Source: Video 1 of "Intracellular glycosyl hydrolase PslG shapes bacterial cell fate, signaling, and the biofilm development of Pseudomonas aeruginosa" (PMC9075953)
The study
The authors ask what PslG does inside the bacterium. PslG is a glycosyl hydrolase encoded within the gene cluster that makes the exopolysaccharide PSL, a biofilm matrix component. They compare the parent strain PAO1 with pslG mutants, by single-cell tracking and at the biofilm level.

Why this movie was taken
It is the PAO1 (intact pslG) example of biofilm formation on a surface; a companion movie shows a strain lacking pslG. Bacteria carry GFP, so green marks the cells themselves; PSL is not labelled. Cells were inoculated into a flow cell, given about 5 min to attach, washed, then grown under flowing Jensen's medium (3 mL/h) at 30 °C. Single panel, fluorescence microscopy with a 100× oil objective; the methods give a field of about 66.5 µm across. One frame every 10 min for 10 h according to the caption, played at 5 fps; no clock is printed, and the file contains repeated frames. Scale bar 5 µm.

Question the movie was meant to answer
How do PAO1 cells occupy the surface over time, and how are they distributed across it?

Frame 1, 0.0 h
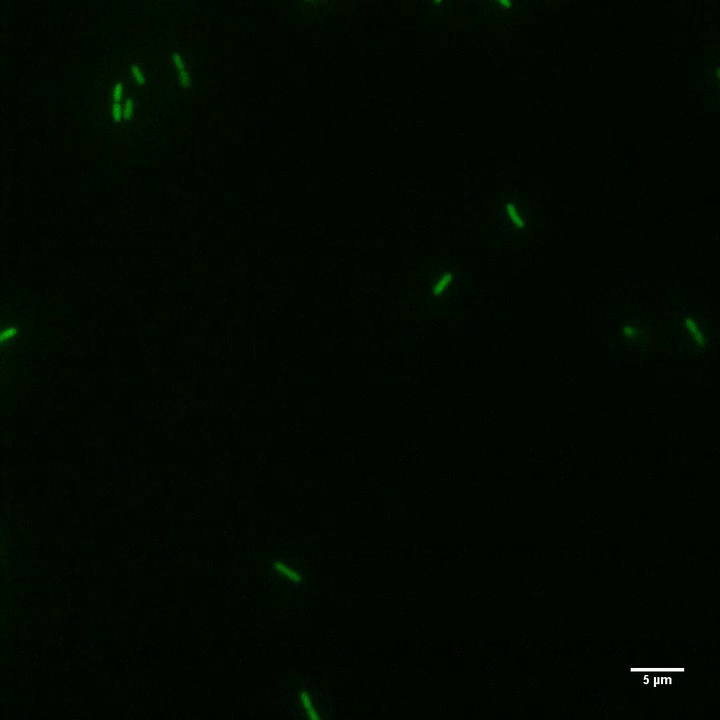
The surface is at the earliest stage of colonization: a founder population of *Pseudomonas aeruginosa* PAO1 has attached, and most of the substrate is empty. About fifteen GFP-filled rods, roughly 2-3 µm long, lie mostly flat and well separated. One appears as a short spot, probably a cell held by one pole and tilted into the flow.

Some founders are already in the division cycle. One rod near the small cluster is pinched at its middle, and two short cells beside it lie end to end, as sisters do just after septation. That cluster could be recent kin or cells that landed together; one frame cannot tell.

In PAO1, known work shows that flagella bring cells to a surface, type IV pili let them crawl by twitching, and the exopolysaccharide PSL promotes adhesion and can be left as trails that bias later cells. PslG, a glycosyl hydrolase encoded with the PSL genes, can cleave PSL, so its activity could affect how firmly daughters stick to each other and to the surface. Here PslG is intact. Occupancy will depend on division, crawling, detachment and arrival from the flow, and the experiment asks whether their balance spreads cells out or piles them into clusters. PSL itself is unseen.

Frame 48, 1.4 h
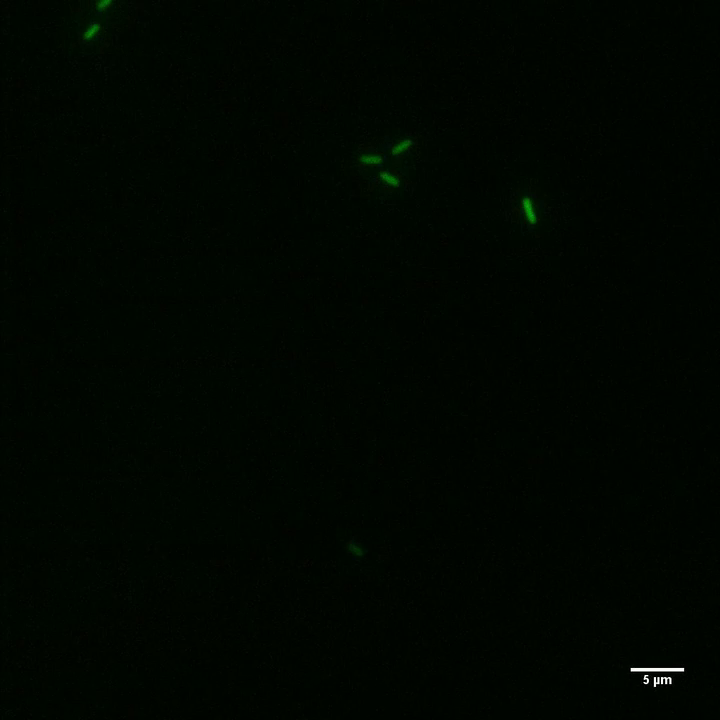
Turnover is almost complete, so the surface is emptier than at the start: about fifteen cells fall to five by 0.5 h and recover only to seven by 1.4 h. By 0.2 h only the lone rod upper right of centre still lies roughly where a first-frame cell lay; the upper-left cluster is gone and the nine or so cells present mostly occupy new sites. Calling those cells founders was premature; many were weakly held and left or crawled away, unless the field was repositioned. In other PAO1 flow cells most landed cells also soon detach, and numbers stay flat for hours despite division (PMC7042694).

The five remaining cells grow and divide, yet progeny keep going missing. In the upper-centre family, two sisters present by 0.2 h separate, elongate and septate by about 1.2 h, roughly an hour per cycle, but only three of four granddaughters remain at 1.4 h. The lone rod to their right splits around 0.9 h and the dim lower cell around 1.2 h; in both, one daughter is soon missing while the other stays.

Sisters swing apart instead of staying end to end, and the family reorients repeatedly, suggesting weak cell-cell bonds and perhaps pilus-driven movement. That would suit PslG trimming PSL, but this movie alone makes it conjecture.

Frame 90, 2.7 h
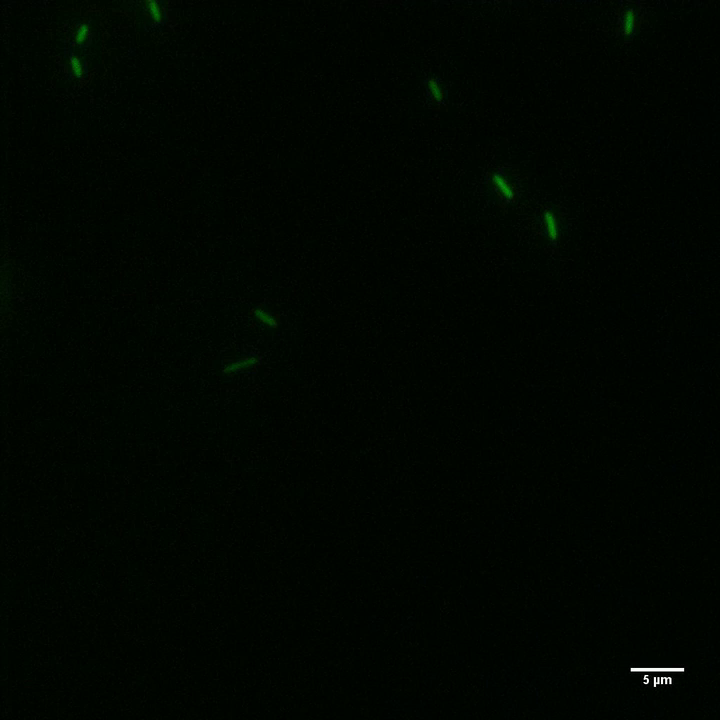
Division continues, but PAO1 daughters scatter instead of building microcolonies, so nine cells are visible after 1.3 h, up from seven. Two members of the central family lengthen and septate by 2.4 h, again about an hour after their own birth; the third is no longer beside them. By 2.7 h the family has dispersed: at most one or two plausible descendants lie several micrometres away, and the rest have crawled off or detached, which ten-minute sampling cannot distinguish.

The right-hand cell splits near 1.8 h. Its daughters rotate independently and move about 6 µm apart while both lengthen, so sisters can separate yet stay attached. Two central cells also come side by side at 1.6 h, then part. The dim lower cell, if one individual, travels roughly 15-20 µm by 2.2 h, probably by twitching.

A bright cell appears on the lower surface at 2.0 h and is gone by 2.7 h, showing that residence can be brief. Weak cell-cell bonding fits this behaviour, but PslG's contribution remains untested here.

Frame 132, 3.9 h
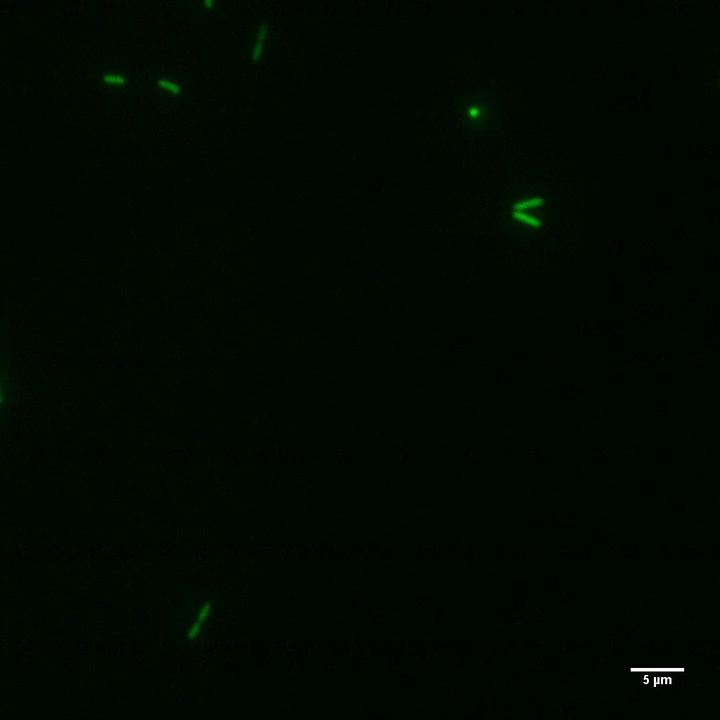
Births and losses nearly balance: at least four cells divide, yet about nine remain, counting those touching the edges, after a brief rise to about thirteen at 3.2 h. The right-hand sisters septate almost together, making four daughters by 3.3 h. Their cycle took about 1.4 h from their own birth near 1.8 h, so the earlier one-hour estimate does not fit every lineage.

The daughters part and reorient within 10-15 minutes, and only three remain by 3.7 h. Two now meet near one pole in a V, perhaps sisters, while a bright spot nearby is probably the third, standing on its pole. Tilting is reversible: a dim cell near the centre stays spot-like from 2.9 to 3.5 h, then lies down and moves off. A similarly dim cell turns up about 12 µm away at 3.8 h, upright, and is septating a few micrometres further on by 3.9 h. If it is the same cell, it walked away and divided; pole-on attachment would then be a way of travelling as much as a step to departure.

A strongly fluorescent cell enters at the left margin, divides, and its daughters slip over that edge one after the other, probably by crawling, so some losses are not detachment. Dispersal still outpaces local accumulation.

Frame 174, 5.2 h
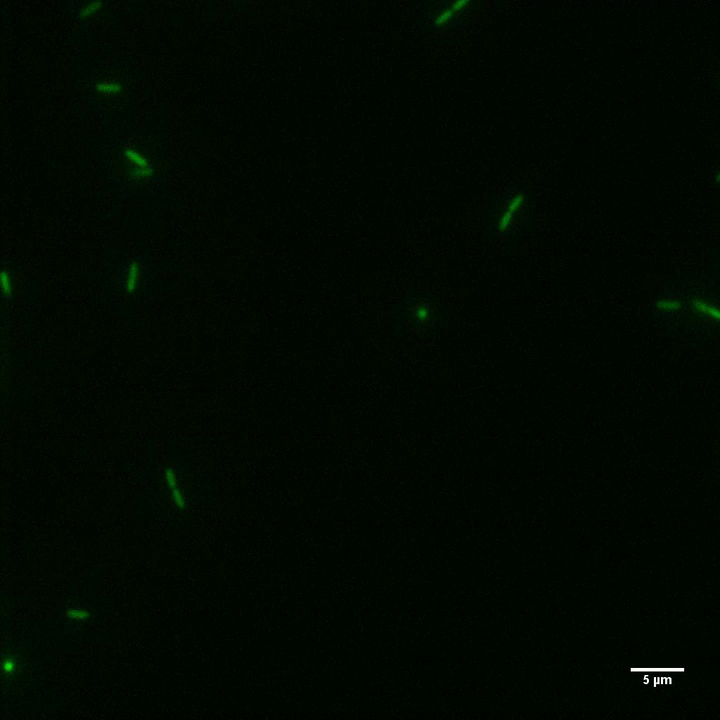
Recruitment now outpaces loss: PAO1 rises from about nine cells to about fifteen, mostly after 4.5 h and with a slightly higher count at 5.0 h, yet the population stays scattered. Division contributes, but cells also appear by 5.0 h in the central and lower areas with no obvious parent nearby, so landing from the flow or crawling in probably adds to it.

The right-hand lineage shows the turnover. One V-partner leaves or tilts upright by 4.1 h; the other septates by 4.3 h, its daughters hinge apart, one is missing by 5.0 h, and the remaining one is dividing by 5.2 h, about an hour per cycle. One stays while one goes resembles the unequal sister behaviour linked to cyclic-di-GMP in other *P. aeruginosa* studies, but that signal is unseen here.

Two upper-left cells, first about 5 µm apart, touch by 4.5 h, at least one divides, and the group loosens by 5.0 h. Contact therefore does not seed a lasting cluster, consistent with weak cohesion.

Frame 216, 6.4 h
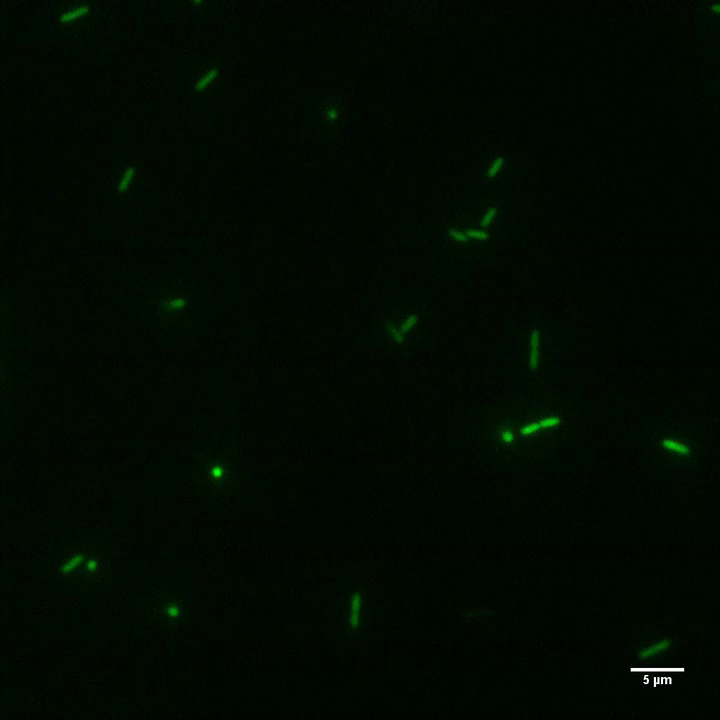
Births and arrivals now exceed losses, so surface occupancy rises from about 15-18 cells, depending on how septating pairs are counted, to about two dozen, still scattered and without microcolonies.

Kin cohesion is more variable than I implied. The right-hand sisters stay hinged pole to pole through 6.0 h, lie side by side at 6.2 h, and by 6.4 h four short cells lie nearby, best explained by both having divided. This brief family cluster may reflect weak adhesion or simply slow separation.

In the upper-left group, several divisions around 5.8 h produce a local crowd, which thins by 6.4 h as daughters spread or leave.

Near the right edge, a pair at 5.6 h seems to yield one upright daughter; if the same cell persists, it travels roughly 14 µm by 6.4 h, mostly upright. *P. aeruginosa* is known to "walk" this way using pili, so standing on a pole is not just a prelude to detachment; it may help spread progeny.

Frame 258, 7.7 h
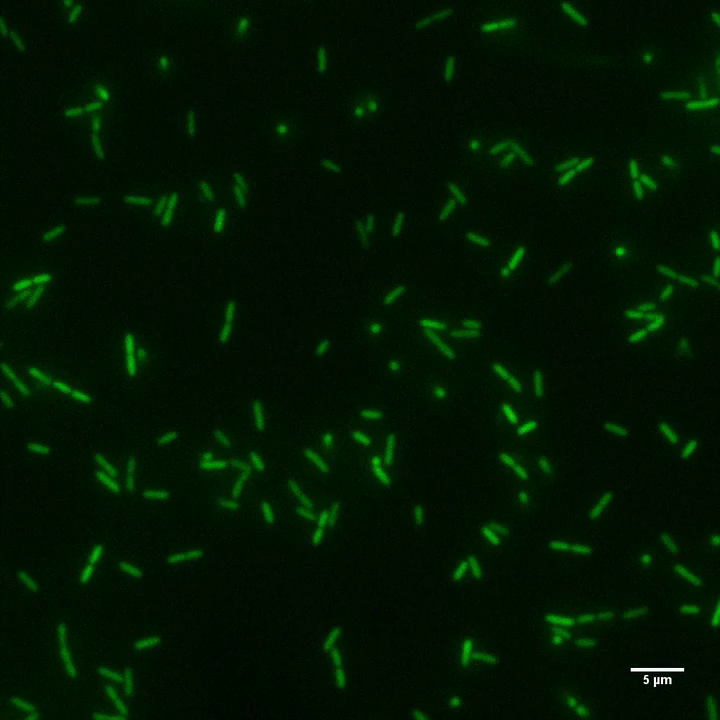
Recruitment now drives colonization: the population climbs from about two dozen cells to roughly 170, faster than division alone could manage. Its growth is close to exponential rather than a sudden jump, doubling about every half hour, whereas an hour-long cycle would give little more than one doubling over 1.3 h. Progeny shed elsewhere in the flow cell are probably landing here, with some crawling in; many septating rods show that local growth also contributes. Other PAO1 flow cells show the same pattern, a long flat phase and then an exponential rise as more lineages stay long enough to divide (PMC7042694).

Upright cells can recommit to the surface. Three bright cells right of centre bunch together upright or steeply tilted at 6.6 h, lie down as a three-armed star by 6.8 h, and three flat cells still share the site at 7.0 h. The brightest divides around 7.5 h, about 1.1 h after the previous split, so the cell cycle has not shortened to match the rise. Two bright cells remain there at 7.7 h, arguing against a wholesale field shift.

Small groups now dot the surface, but a hazy knot of about eight cells below centre at 7.4 h has opened by 7.5 h and loosened further by 7.7 h. PAO1 is filling space as a dispersed population, consistent with weak cohesion.

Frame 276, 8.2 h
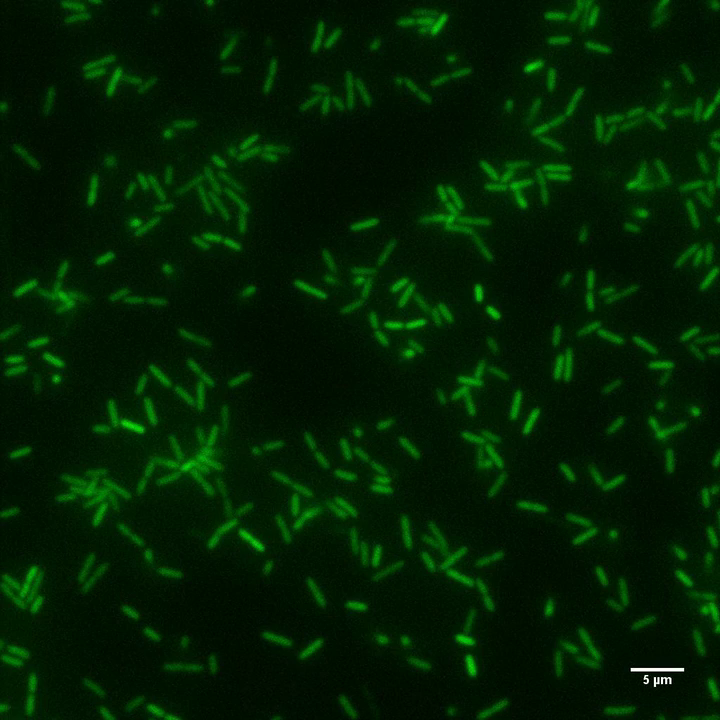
Colonization keeps its steep pace: PAO1 roughly doubles, from about 170 cells to about 350-400, in half an hour. An hour-long cycle would add only about 40%, so cells landing from the flow or crawling in must supply much of the rest. Division does continue. One bright rod right of centre swings around by 8.0 h while constricting, and by 8.2 h its two short daughters have parted but remain neighbours.

Most cells lie flat, and the upright share falls to about one cell in eighteen. Their absolute number hardly changes, so the added cells are mainly lying flat on the surface.

Crowding now creates loose patches with empty lanes between them. In the lower left, a crowd first evident by 7.9 h persists, though its cells rearrange, and it becomes two groups, one a star of crossing rods whose haze may mean some cells are tilted or overlapping. The neighbours' changing arrangement still fits weak cohesion, even though the spread is no longer uniform. PslG's role cannot be judged here.

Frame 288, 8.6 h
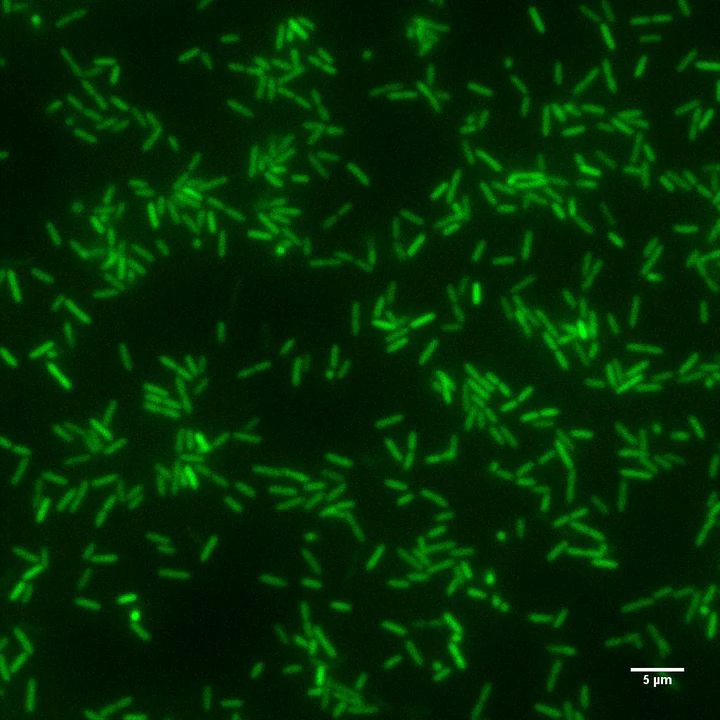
PAO1 keeps filling the surface but more slowly, from about 350-400 cells to perhaps 470-540. Hour-long cycles would add about 30% in this time, close to the whole gain, so the excess of arrivals over departures that drove the earlier doubling has largely faded, although cells still move in locally. Right of centre, a group of about three rods at 8.4 h becomes a loose group of more than a dozen by 8.6 h, far too fast for division.

The bright sisters divide their fates: one stays put and elongates, while the other leaves its side by 8.4 h. A bright upright cell nearby, then a bright rod in that new group, could be the departed sister walking away, but ten-minute sampling cannot prove it.

Some crowded sites now last. The lower-left star remains occupied, though rearranged, while its neighbour spreads out; a small knot near the top becomes compact and hazy, probably with overlapping or tilted cells. An open region left of centre remains sparse. Weak cohesion therefore does not rule out uneven occupancy, and unseen PSL trails could favour revisited sites.

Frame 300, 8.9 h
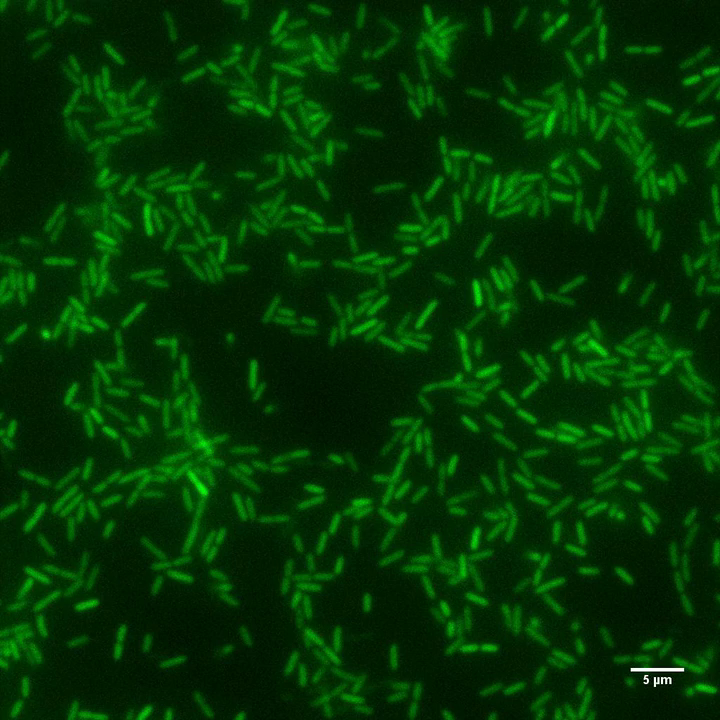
PAO1 is linking its loose crowds into a branching, mostly single-layer network around open lacunae, as the population rises from perhaps 470-540 to roughly 650-720 cells. Hour-long cycles would add about 25-30% against the 35-40% gained, so division could now supply most of it, although arrivals continue.

Redistribution is still rapid. Small rafts of rods tighten by 8.7 h, then many loosen or shift by 8.9 h, when chains of cells bridge former gaps. Right of centre, several rods lie side by side. Twitching *P. aeruginosa* is known to move in such aligned groups, but passive packing could also align them. Only one or two cells in a hundred look upright, so nearly all the population is lying flat.

The lower-left star has now persisted for about an hour, gaining radiating arms and a hazy, probably overlapping core. Nearer the centre, cells move into the upper edge of the sparse region but leave a gap over 10 µm wide. Residents could be favouring traffic along occupied tracks, but PSL guidance remains a guess.

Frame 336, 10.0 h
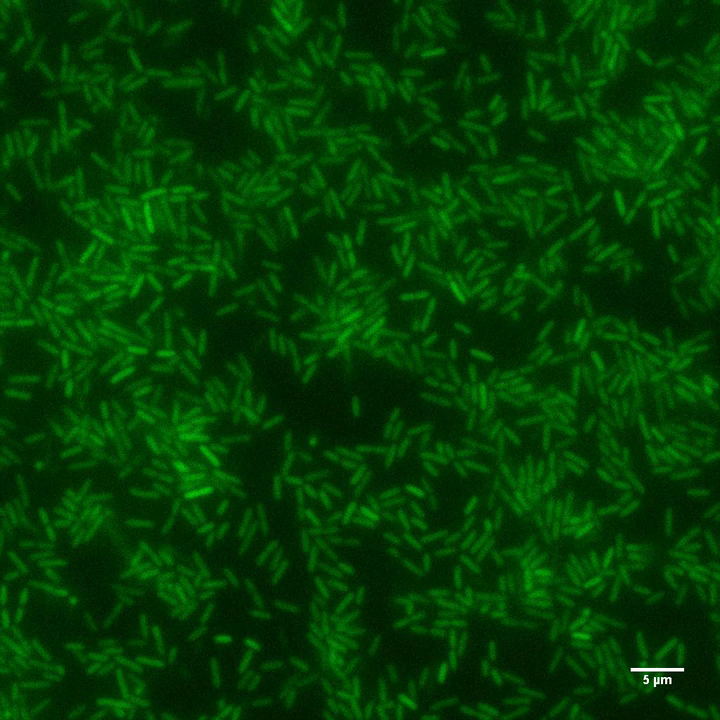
PAO1 is turning its branching network into a nearly field-wide mat, rising from about 650-720 to perhaps 1,100-1,200 cells. That is less than the doubling that hour-long cycles would give, so division could supply it all, and either departures or slower cycles now hold it back. The bright sister that stayed put right of centre splits around 9.2-9.3 h, about 1.1 h after its birth, so at least one cell has not slowed.

The mat stays fluid. Toward the lower right, cells bunch into aligned rafts by 9.1-9.3 h, regroup by 9.5 h, and by 9.8 h have largely closed the gap beside them, so the lacunae in my last note were mostly temporary. Even the central one is partly filled by scattered cells at 9.3-9.5 h before reopening, smaller, while a dense, hazy crowd forms on its upper border by 9.8-10.0 h. A larger hazy crowd toward the upper left peaks by 9.7 h and loosens somewhat by 10.0 h.

The lower-left star has lasted about two hours, thinning around 9.5 h, with a few bright rods still near its core, so some sites hold cells despite the exchange. Haze there suggests tilt or early stacking, but no discrete tall microcolony is evident. PAO1 thus ends broadly spread, unevenly dense and mostly one layer deep. Intact PslG may favour this by helping daughters part, but PAO1 alone cannot test that.

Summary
PAO1 colonizes this surface by coupling growth to exchange: cells land, crawl, divide and leave. Early on, loss cancels birth. Almost every first-frame position is vacated by 0.2 h, about fifteen cells fall to five by 0.5 h, and only nine are present at 3.9 h, although tracked lineages divide roughly every 1-1.4 h. Daughters hinge apart, stand on a pole, move away or disappear. From about 4.5 h gains exceed losses, giving two dozen cells at 6.4 h. The count then rises almost exponentially, to about 170 by 7.7 h and 350-400 by 8.2 h, doubling about every half hour while a tracked bright cell still takes about 1.1 h to divide, so landing or crawling in must contribute. Growth then slows, to perhaps 1,100-1,200 cells by 10.0 h, a pace division could supply alone. Crowds form, rearrange and join into a broad, mostly single-layer mat with hazy patches. Such mobility fits weak cohesion, plausibly helped by PslG cutting PSL, but neither molecule is seen.

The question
PAO1 occupies the surface in two phases: sparse, high-turnover residence until about 6.4 h, then rapid spreading across nearly the whole field. Its cells end up widely but unevenly distributed, with transient rafts, some lasting crowds and shrinking gaps, and no discrete tall microcolony. The companion strain lacking pslG differs strikingly: its daughters often stay joined end to end, and a few founder families grow in place into dense microcolonies amid largely bare surface. One field of each supports a role for PslG in letting daughters disperse, without showing how. The mechanism may not be simply less PSL glue in PAO1, because an earlier study found that deleting pslG lowers PSL output (PMC6813494). Ten-minute sampling cannot separate crawling from landing or detachment, and haze hides any layering. The file holds 57 distinct images; if they are exactly 10 min apart the run lasts 9.3 h and all times here are about 7% too long.

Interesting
1. After hours of near balance the population doubles about twice as fast as its cells divide, from 6.4 to 8.2 h. A flat phase followed by exponential rise is known for PAO1, as more lineages stay long enough to divide (PMC7042694), but better staying alone cannot exceed the division rate. Progeny shed upstream may be landing, or cells crawling in. I am confident of the excess, not its source. Faster imaging, photoconverted residents and counts of cells in the flow would separate these.

2. Upright cells are about a quarter of the population at 6.4 h but only about 3% at 8.6 h. Cells may be shifting from pole-on exploration to flat residence, perhaps through cyclic-di-GMP; alternatively, crowding may lay them down or hide them. The trend is fairly secure, the mechanism speculative. A cyclic-di-GMP reporter and pilus mutants would test it.

3. The lower-left star keeps its place from about 8 to 10.0 h, though it thins near 9.5 h, while a nearby central gap partly fills at 9.3-9.5 h and then reopens. PSL left by earlier visitors could favour reoccupation, but chance or surface variation could too. Confidence is low; lectin staining of PSL with visit-history maps, including in a PSL-deficient strain, would test this.

